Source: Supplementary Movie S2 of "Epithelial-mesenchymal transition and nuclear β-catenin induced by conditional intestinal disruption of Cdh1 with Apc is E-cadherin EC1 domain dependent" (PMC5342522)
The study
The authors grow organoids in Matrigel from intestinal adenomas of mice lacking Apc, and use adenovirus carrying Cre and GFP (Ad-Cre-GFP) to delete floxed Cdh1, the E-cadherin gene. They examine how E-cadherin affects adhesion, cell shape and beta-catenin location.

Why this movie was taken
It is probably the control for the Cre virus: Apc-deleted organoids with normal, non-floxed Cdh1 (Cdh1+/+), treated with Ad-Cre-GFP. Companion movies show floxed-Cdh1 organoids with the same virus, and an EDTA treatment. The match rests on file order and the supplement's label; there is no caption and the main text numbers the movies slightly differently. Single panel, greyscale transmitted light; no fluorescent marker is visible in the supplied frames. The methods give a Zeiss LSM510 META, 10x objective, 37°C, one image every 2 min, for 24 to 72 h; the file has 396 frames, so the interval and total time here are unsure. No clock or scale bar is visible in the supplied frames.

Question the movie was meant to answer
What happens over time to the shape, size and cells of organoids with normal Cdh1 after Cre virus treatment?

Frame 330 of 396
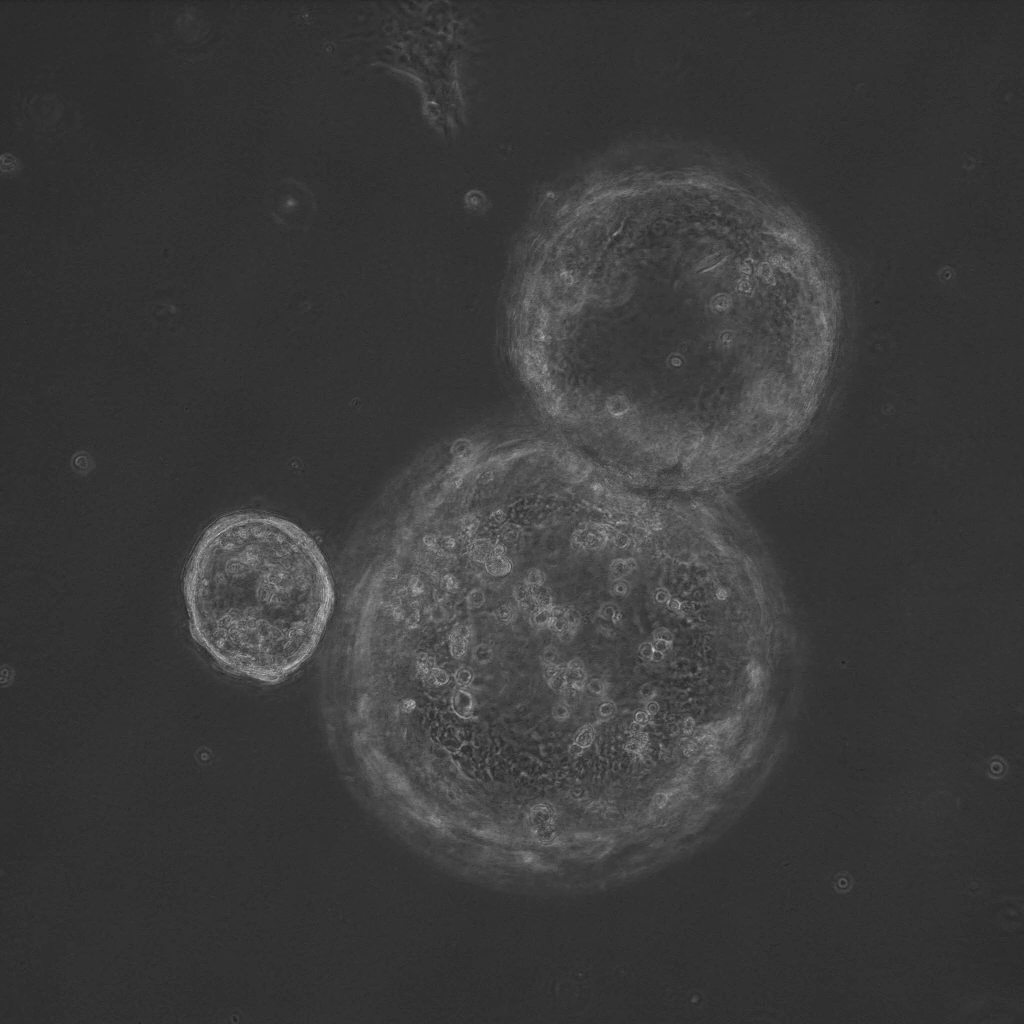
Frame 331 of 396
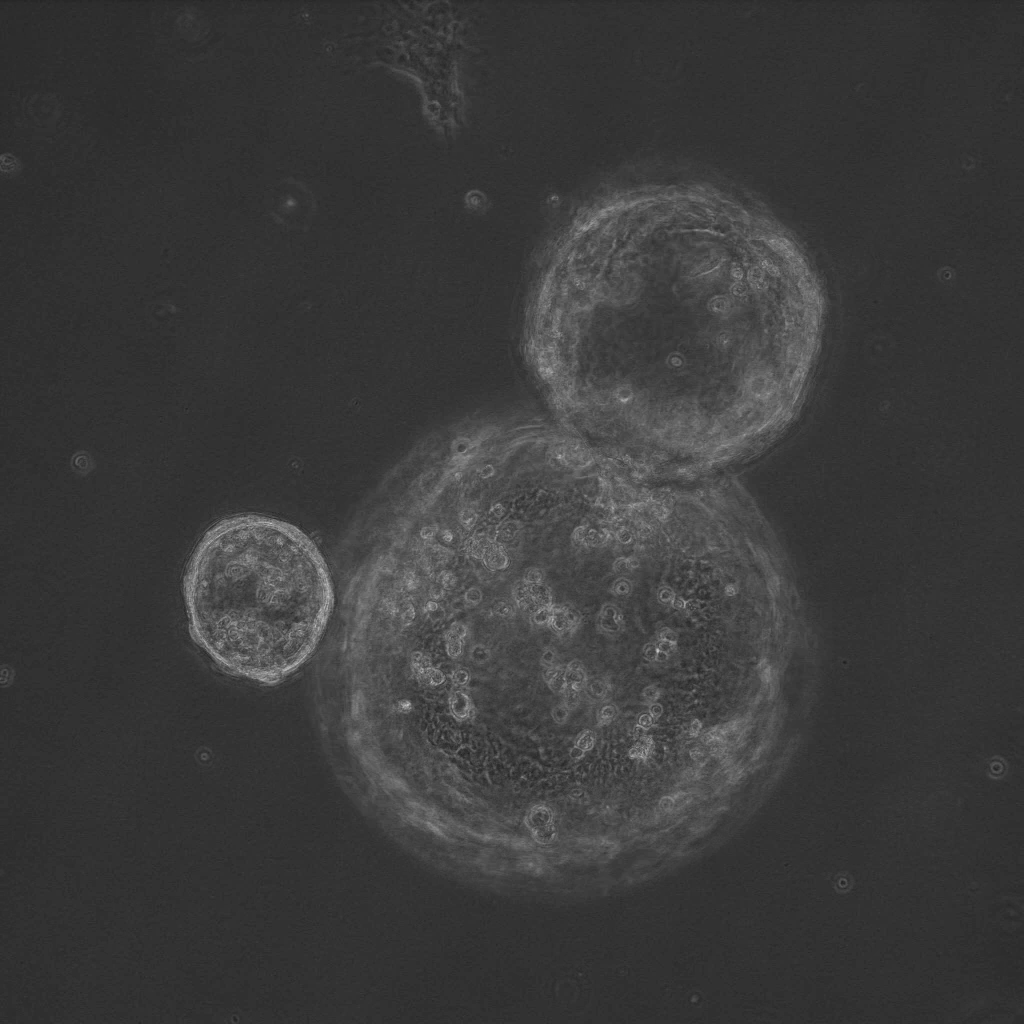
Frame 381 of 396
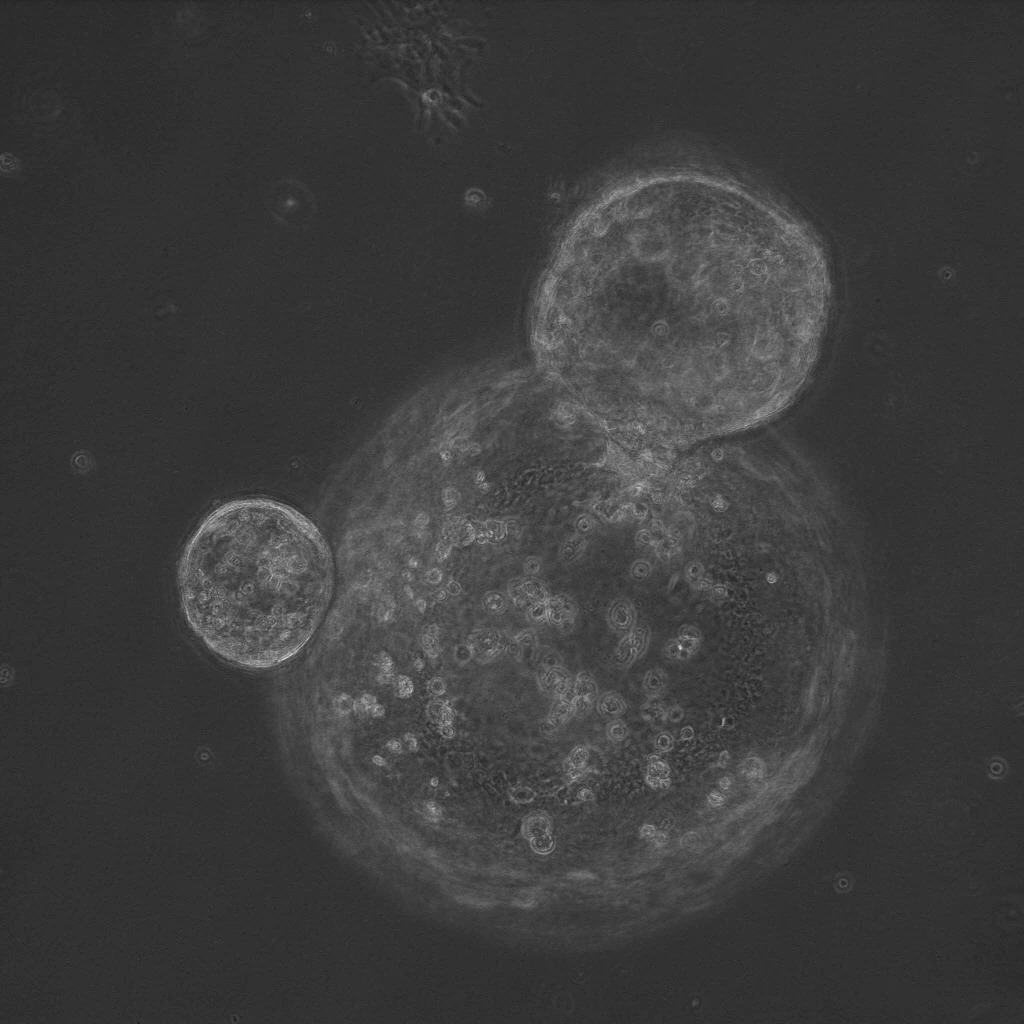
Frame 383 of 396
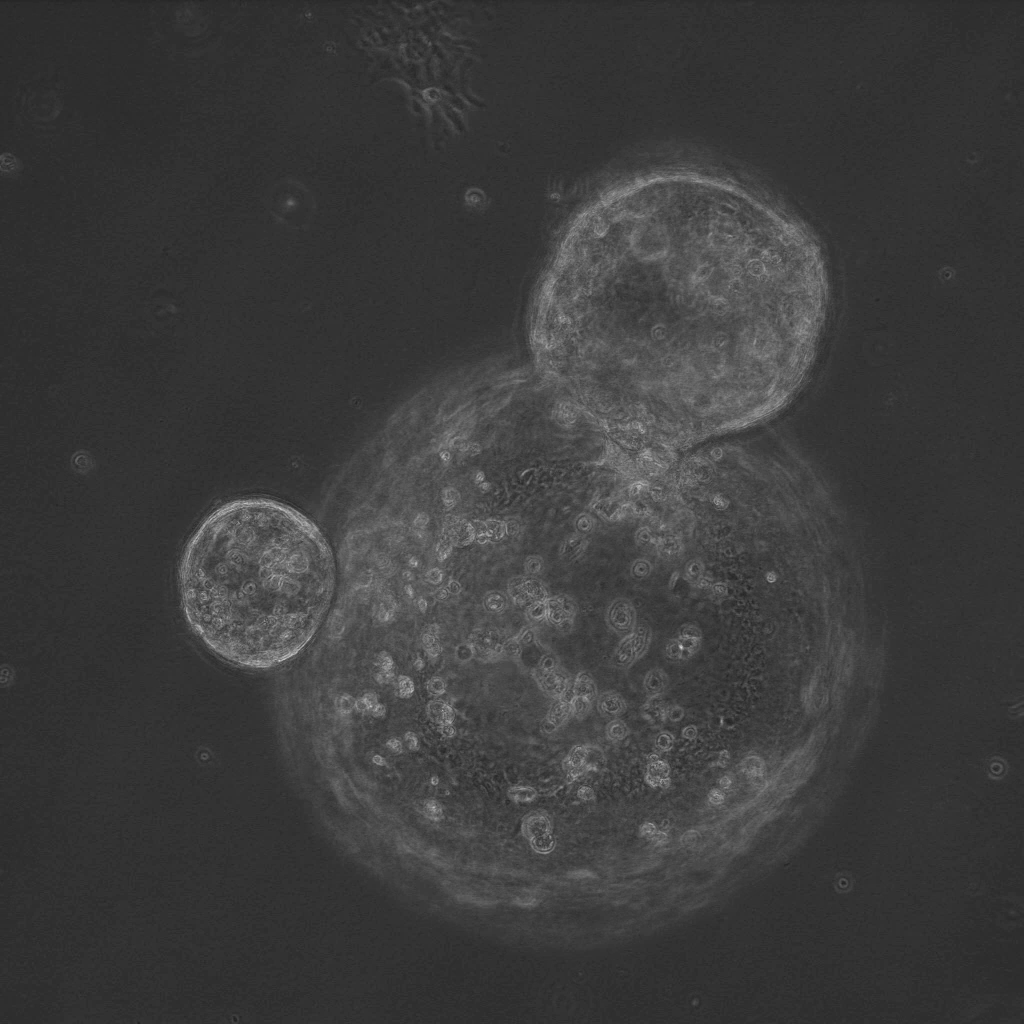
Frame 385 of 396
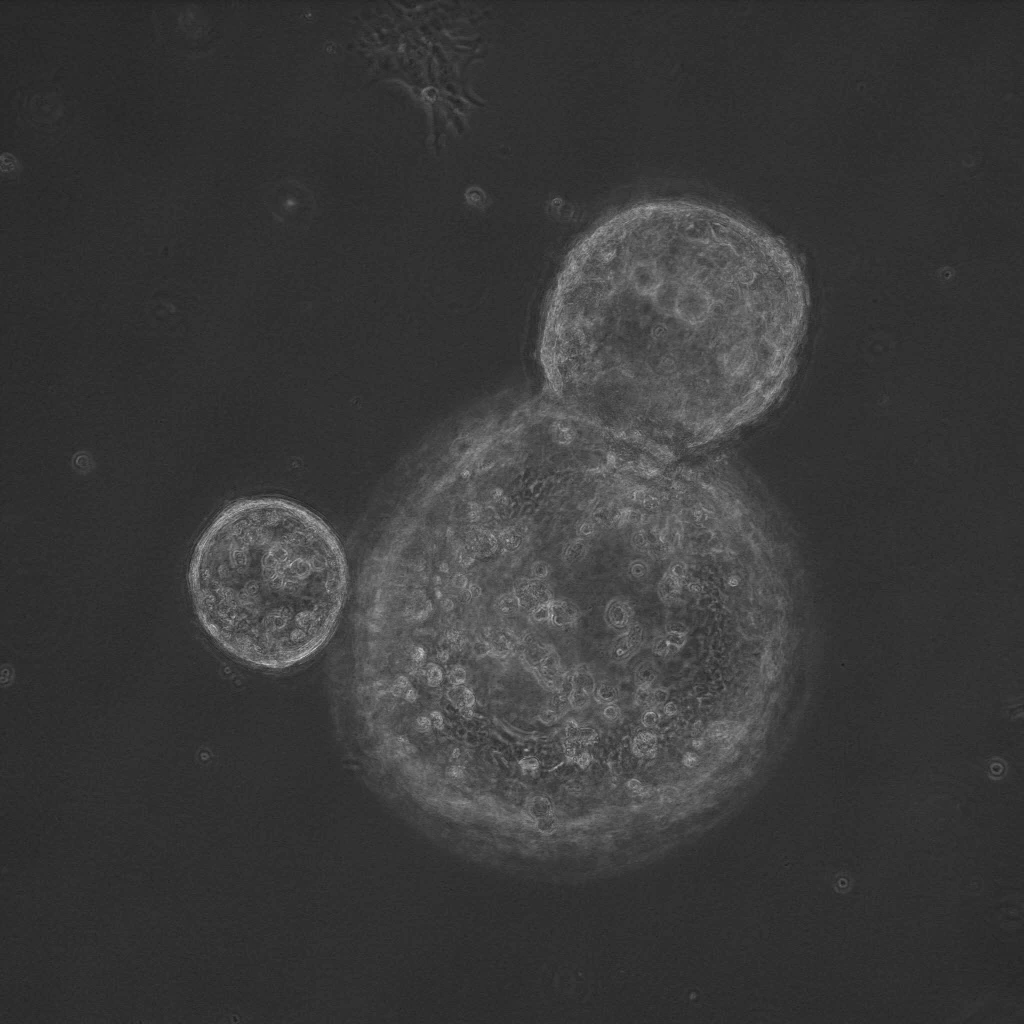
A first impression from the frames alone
Two separate cysts appear to join their lumens and then behave as one hydraulic unit. Seen: at 330-332 the upper cyst narrows while the largest widens in the same step. The upper then stays narrow for about 50 frames, although it refilled after every earlier collapse, while the largest keeps inflating. At 383-385 both shrink in the same two steps, whereas before 330 each could collapse while the other stayed full. Ragged tissue and a funnel appear at the contact from 331. Inference: a breach at the contact opened into the neighbour's lumen rather than the gel, and the smaller cyst drained into the larger, as expected if wall tensions are similar. Established: touching cholangiocarcinoma organoids can open a connection and merge (PMC7903752). The opening itself is not resolved, and tethering plus a slow leak could look similar.

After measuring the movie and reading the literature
One organoid empties into its touching neighbour
In one time-lapse of mouse gut adenoma organoids, a fluid-filled ball once lost about as much volume as its larger touching neighbour gained, then stopped refilling and later shrank in the same frames as it, as if a hole had opened between their two cavities.

What could not be tested comes first: there is no tracer, 3D stack or junction label, so no hole is seen. It is one event in one pair.

Three fluid-filled organoids sit in gel, two touching. Each swells and deflates. Did the touching pair join cavities near frame 330?

The observation holds. From outlines in every frame, the upper cyst lost 11.4 and the largest gained 11.7 (10^6 px^3) over 327-333 relative to trend; the ratio is 0.96-1.17 across windows and radius offsets. In 178 quiet windows the largest never deviated by more than +2.1. Free edges move while the stage drifts at most 0.4 px.

The movie holds its own controls. In 4 of 4 earlier upper losses the largest changed by -0.5 to +0.3; in 2 of 2 solo collapses of the largest the upper kept filling. Vacated space alone therefore does not make the neighbour expand.

A connection explains what follows, in part. The upper no longer refills. Per unit surface, the largest fills faster than in any earlier window before joining, while the pair together stays within its earlier range (0.0076 against 0.0050-0.0081), as if the upper's secretion went to its neighbour. Both shrink in the same frames at 383-385, the third organoid does not. A funnel appears at the contact at 331-332.

Some measurements go the other way. The final losses are unequal, 29% and 46%. Small volume fluctuations of the two are not correlated after joining (r = 0.08), though they were before (0.58-0.92), probably from a shared imaging component. A seam shows again at 385-396. The largest's filling was already speeding up before 330. So drainage through a breach is about 80% likely; a connection lasting to frame 383 about 65%, on one joint shrinkage.

The paper does not report it. The movies are cited for dispersal and motility, and fusion words do not occur. Figure 4a shows stills apparently from this movie under a floxed, no-virus heading, while the supplement labels it virus-treated; genotype is uncertain and nothing follows about Cre or E-cadherin. Figure 5 and Supplementary Figures S8, S9 and S11 show no joining.

Touching cholangiocarcinoma organoids are known to open a shared lumen (PMC7903752); pressure-driven lumen fusion (PMC12238380) and small-to-large flow in theory (PMC8445475) are also in print. What is left is a frame-by-frame volume balance in one pair. Neither companion movie has a touching pair in the frames viewed.

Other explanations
Transient opening that resealed, with the upper then simply failing to secrete, and a mechanically linked shrinkage at 383-385 (about 0.12). For: fluctuation test, seam at the end, unequal losses. Against: funnel persists to 383; combined filling per area is kept while the largest alone exceeds every earlier value.
Upper ruptured into the gel and the largest relaxed into the vacated space (about 0.03). Against: in 4 of 4 earlier upper losses the largest did not jump (-0.47 to +0.31).
Tethering plus a persistent outward leak in the upper (about 0.03). For: explains missing refill and could pull the upper at 384. Against: does not explain the +11.7 gain, and a leak to the gel would lower the combined filling rate, which did not fall.
Projection, focus or segmentation artefact (about 0.02). Against: free edges move over 330-332 (largest's right edge 790→812, bottom 894→900; upper's top 138→162, left 506→522, right 848→818) with drift <=0.4 px.

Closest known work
PMC7903752 (opened), nearest: touching cholangiocarcinoma organoids 'initiate an opening connecting both lumens', within one hour at 30-min intervals, called frequent; also inflate-collapse oscillations without synchrony between organoids. Differs: other tissue; the opening expands into one monolayer; in the passages read, no paired volume balance, missing refill or joint shrinkage. It cites Sebrell et al. 2018 (gastric spheroid rupture and fusion), not found, not opened.
PMC12238380 (opened): neighbouring lumens inside one MDCK or pancreatic spheroid fuse by breaking junctions, pressure-driven; one grows as the other shrinks before fusion. Differs: within one aggregate, slower.
PMC8445475 (opened): theory of small-to-large lumen flow. No organoid data.
PMC8097322 (opened): engineered fusion of airway, also mouse intestinal, organoids; rare in 100% Matrigel. No fluid transfer in the passages read.
Left as new: only the frame-by-frame volume balance with same-pair controls, in one pair of adenoma cysts.

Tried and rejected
Full-resolution segmentation returned nothing, redone at half size. Debris clumps gather below the funnel but no particle could be followed across. Fluctuation coupling: r fell from 0.58-0.92 to 0.08 after the event, opposite to a simple 'one unit' expectation; not specific, because r was high while the cysts still collapsed separately. Area-equivalent radii are biased by the split where cysts overlap, so circle fits were used. Left-edge positions of the largest are contaminated by the small organoid. No times or micrometres are given because interval and scale are uncertain.

